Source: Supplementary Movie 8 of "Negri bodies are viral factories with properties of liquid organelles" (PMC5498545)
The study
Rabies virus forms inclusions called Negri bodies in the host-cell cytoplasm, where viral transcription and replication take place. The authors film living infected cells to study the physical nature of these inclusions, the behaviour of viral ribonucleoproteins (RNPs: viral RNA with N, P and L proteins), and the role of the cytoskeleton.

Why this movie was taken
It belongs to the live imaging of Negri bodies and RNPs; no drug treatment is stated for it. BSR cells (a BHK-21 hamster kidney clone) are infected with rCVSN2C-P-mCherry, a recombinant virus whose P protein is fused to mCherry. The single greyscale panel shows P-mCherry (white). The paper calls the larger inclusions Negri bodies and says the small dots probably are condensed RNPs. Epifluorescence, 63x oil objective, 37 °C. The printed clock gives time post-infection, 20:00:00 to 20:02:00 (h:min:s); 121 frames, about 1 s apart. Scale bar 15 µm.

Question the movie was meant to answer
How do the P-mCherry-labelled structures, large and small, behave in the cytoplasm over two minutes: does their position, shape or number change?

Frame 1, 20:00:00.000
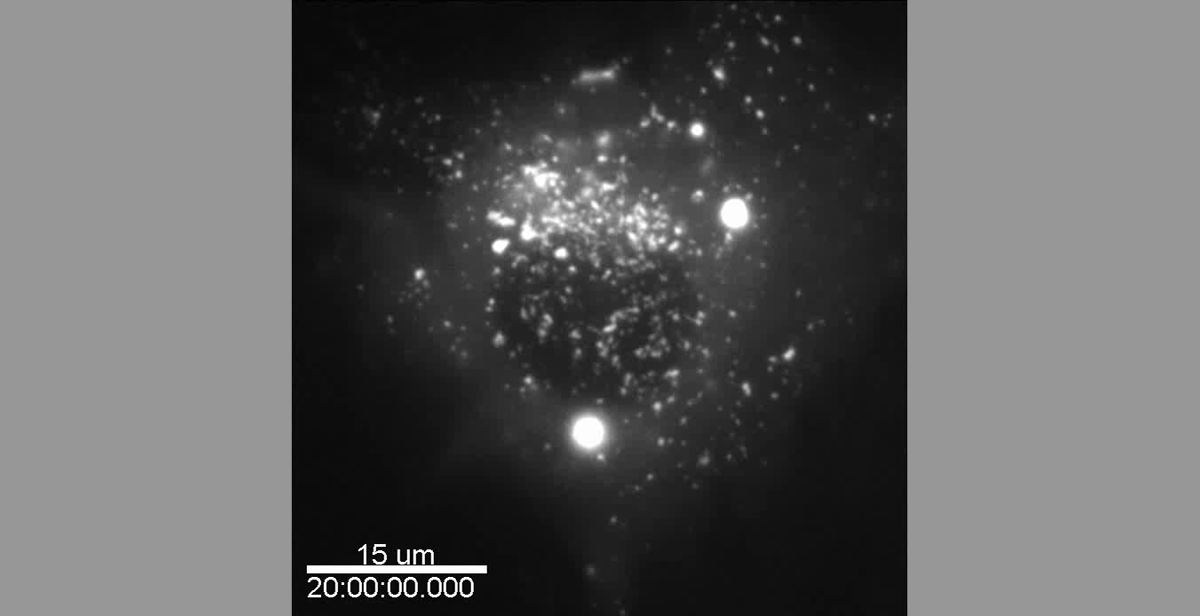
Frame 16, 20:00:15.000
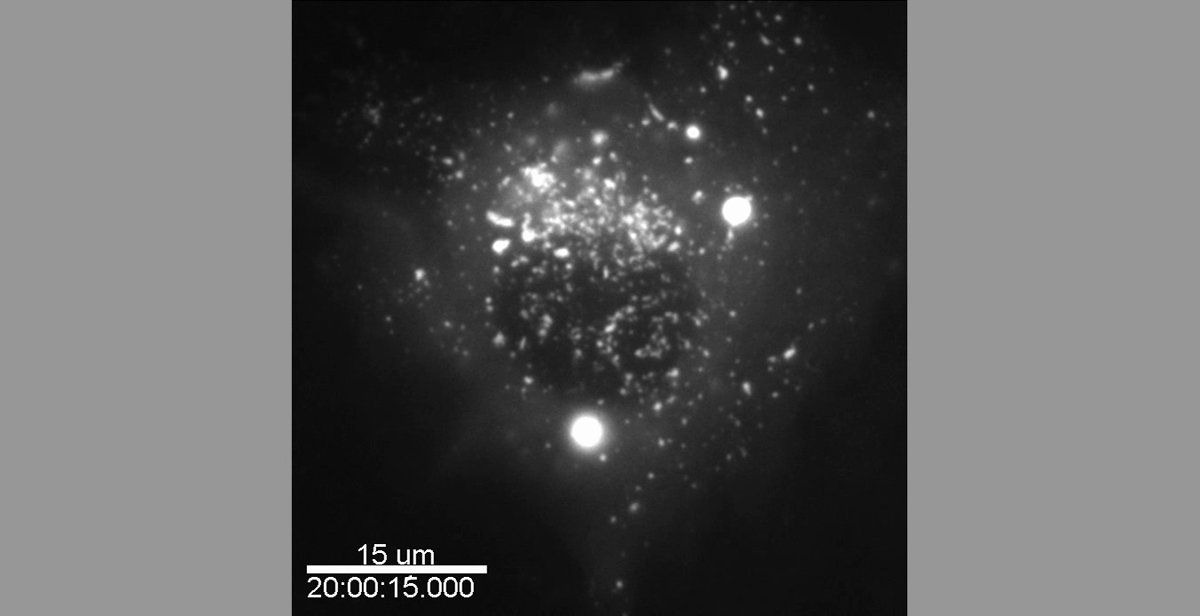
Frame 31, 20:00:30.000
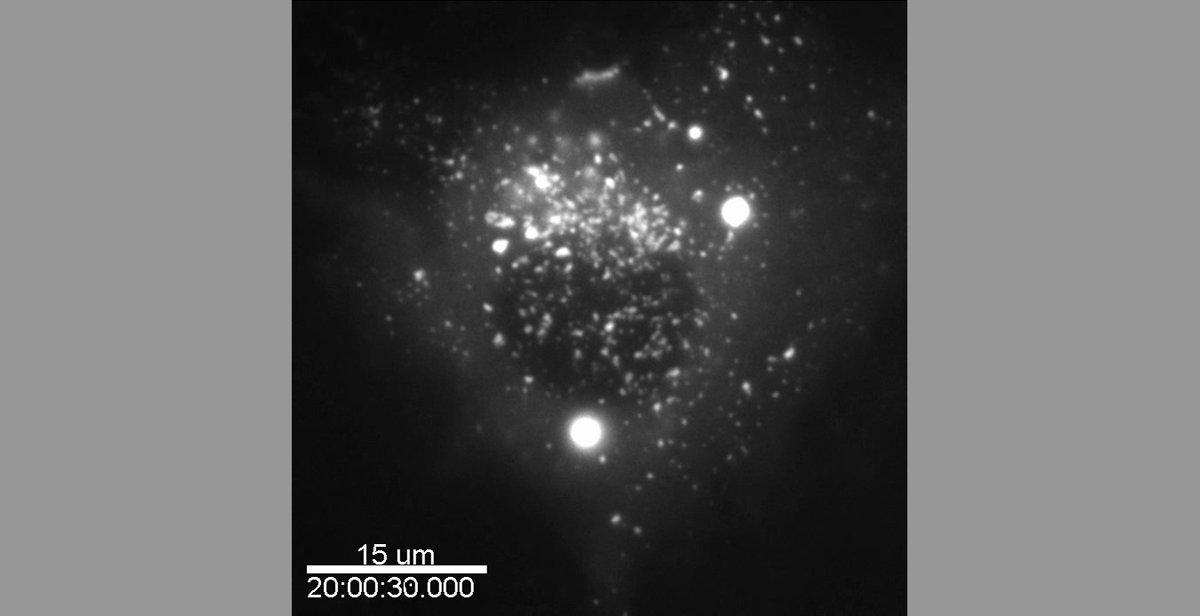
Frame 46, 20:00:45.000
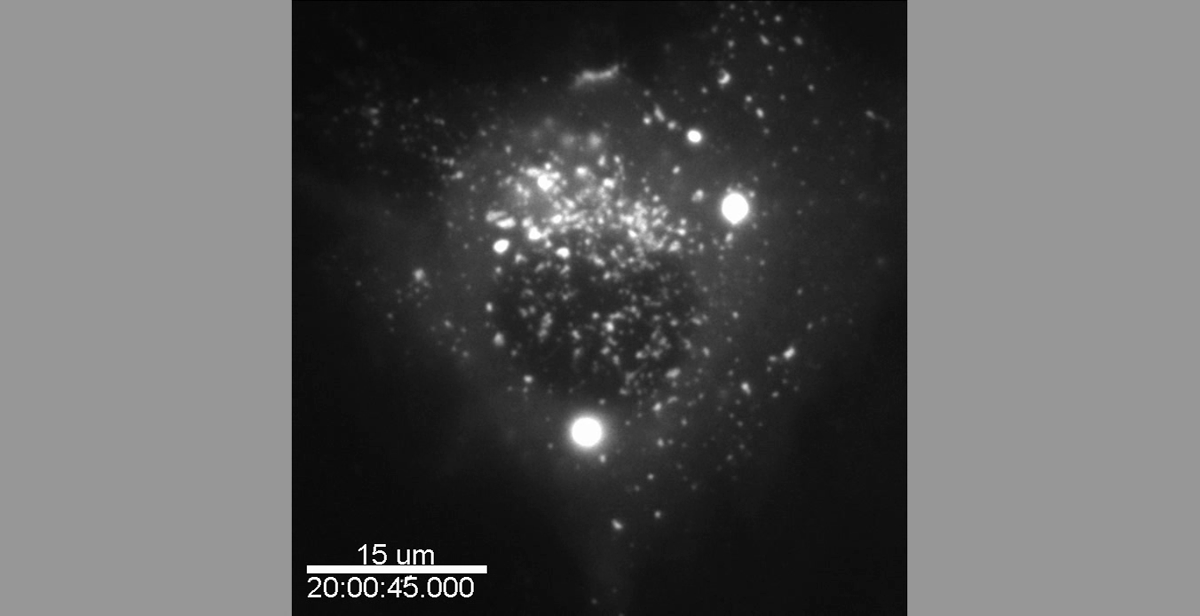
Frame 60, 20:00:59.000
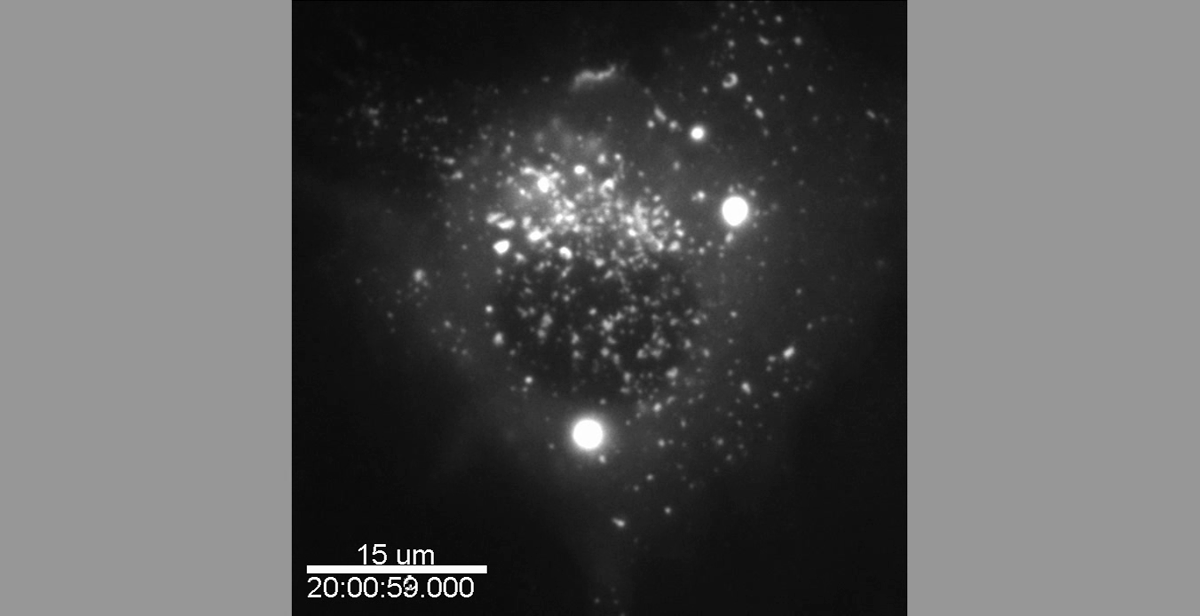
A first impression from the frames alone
A satellite dot stays in place while the Negri body drifts away from it, and the body's taper points roughly toward the dot. Seen: a small elongated dot or stalk lies below the body from the first frames, looks like a short tail around frames 11-31, and is still at nearly the same place at frame 121. Meanwhile the body's centre shifts by a little under 1 µm away from it, and the body's lower end becomes tapered. Inference: the dot could mark an anchor or thin bridge holding the lower pole while something draws the body the other way. That would explain both the taper and the incomplete rounding. It could also be an RNP held at its exit site. The notes mention the dot but not that it is stationary relative to the moving body.

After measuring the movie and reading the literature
A virus droplet moves off a fixed dot
In one rabies-infected cell, one virus factory drifts about 1 µm from a tiny dot that stays put and becomes pointed at both ends, but nothing measured shows that the dot holds it.

One pair, in one cell, is involved. The observation holds. A small dot below the Negri body shifts 0.05 µm in two minutes (121 of 121 frames tracked), while the body's centre moves about 0.98 µm, mostly upward. The cell's other large body moves 0.14 µm and the nucleus does not drift. The edge-to-dot gap grows from 0.75 to 1.62 µm, and the body goes from aspect 1.1 to 1.25-1.33.

The proposed cause, a dot anchoring the lower pole, is not supported. The tip misses the dot by 9-12°. The lower tip itself moves 0.70 µm and the upper 0.98 µm, and both ends become pointed. Taper rises with separation (rho 0.89), but any fixed point below the body gives the same value. Signal at the body's edge toward the dot fades from 43 to 4 grey levels as the taper grows, and the dot has no extra signal on its body-facing side in 75 of 75 early and middle frames, though small dots on the far side make that test conservative. An unlabelled tether remains untested.

Some results speak for the first reader. The dot is not merely one of a still field: only 14 of 324 dots move so little, and 5 of 7 neighbours within 3 µm shifted upward. Something may hold it, or it lies at another depth. My own alternative also met contrary results: the long axis is about 14° off the direction of motion, speed does not predict shape, and stepwise motion of near dots follows the body weakly.

What remains is a local shift. All 5 persistent dots within 2.6 µm of the body moved the same way, and the effect fades beyond 4 µm. The body appears to have moved and deformed with its surroundings. The agent is inferred: no cytoskeleton, membrane or depth information exists.

Non-round bodies are ordinary. The source paper shows axial ratios above 1.2 in about a quarter of bodies, late loss of sphericity and angular bodies ejecting RNPs. Stress granules are thought to be deformed by microtubules, and VSV inclusions move with actin-dependent traps. Fig. 5b shows this very cell as a projection, without discussing this pair in the parts I read. None of four other movies showed a dot-directed taper, but they were viewed, not tracked for pairs. This is a single new instance of a known kind of behaviour; a z-stack with tubulin or ER label would decide.

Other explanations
1. Dot anchors the lower pole, causing the taper (about 0.1). For: separation correlates with aspect (rho 0.87) and taper (0.89), and after quadratic detrending (0.64, 0.61); the dot stays still where 5 of 7 neighbours shift; trailing pole lags by 0.28 µm. Against: arbitrary points below the body give the same correlations (0.84, 0.89); tip misses by 9-12°; lower pole moves 0.70 µm; upper pole also tapers. Edge signal toward the dot falls from 43 to 4 grey as taper grows. On the side facing the body the dot is never brighter than on its far side in frames 1-75 (0 of 75 frames at 6 px) and in only 10 of 46 later; this mirror test is conservative because small dots lie on the far side. A P-negative or sub-resolution tether is untested.
2. RNP ejected or held at an exit site early, then left (about 0.1). For: body and dot joined at grey 150 to about frame 31, tail-like at frames 20-23. Against: the dot exists at frame 1, no ejection is seen, blur over 0.75 µm may join them, and the mirror test shows no excess.
3. Dot at another depth, e.g. basal, passed by chance (about 0.4; overlaps the best reading). For: it ignores the local shift; the paper places dots basally and inclusions medially. Not testable here.
4. Drift, focus or threshold artefact (under 0.05): control body and nucleus stay; shape holds at grey 200 and 240.
5. Different dots in turn (under 0.05): no gaps.

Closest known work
Nearest: PMC5498545 (source; opened, passages and figures): non-spherical bodies, reversible deformation, ejected RNPs. Left as new: only this single timed pair, a body moving about 1 µm from a still dot.
PMC9106579 (opened, passages): elongated stress granules match elongated gaps in microtubules, interpreted as deformation by the network; fixed cells, other organelle.
PMC10939199 (opened, passages): VSV inclusion bodies move by movement of actin-dependent traps and are irregular; no taper or satellite in the passages read.
PMC7326962 (opened, passages): 97% of VSV RNPs jiggle in traps, sigma 0.06 µm, close to this dot's SD; but they hop about once per second and were followed for 4 s, so two minutes without hopping is not explained by it.
PMC10191439 (opened, passages): stress granules with non-spherical base shape.
PMC9767369 (opened, passages): RNA makes rabies N0-P droplets lose sphericity.
PMC7835873 (opened, passages): review; ejection mechanism unknown.

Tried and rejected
First dot tracker was captured by the bright body; replaced by LoG peaks. Persistent-dot number is 336 with sub-pixel peaks and 324 with whole-pixel peaks; conclusions are the same. Separation-taper correlation rejected as evidence for an anchor. Stretch along motion, my earlier reading, not confirmed. 'The dot is just one of a still field' withdrawn: near dots move. Streak at frame 81 not counted as a bridge: edge excess 0-14 grey in frames 75-92, within or near controls. The bridge measure detects the early join, but P-labelled links only.

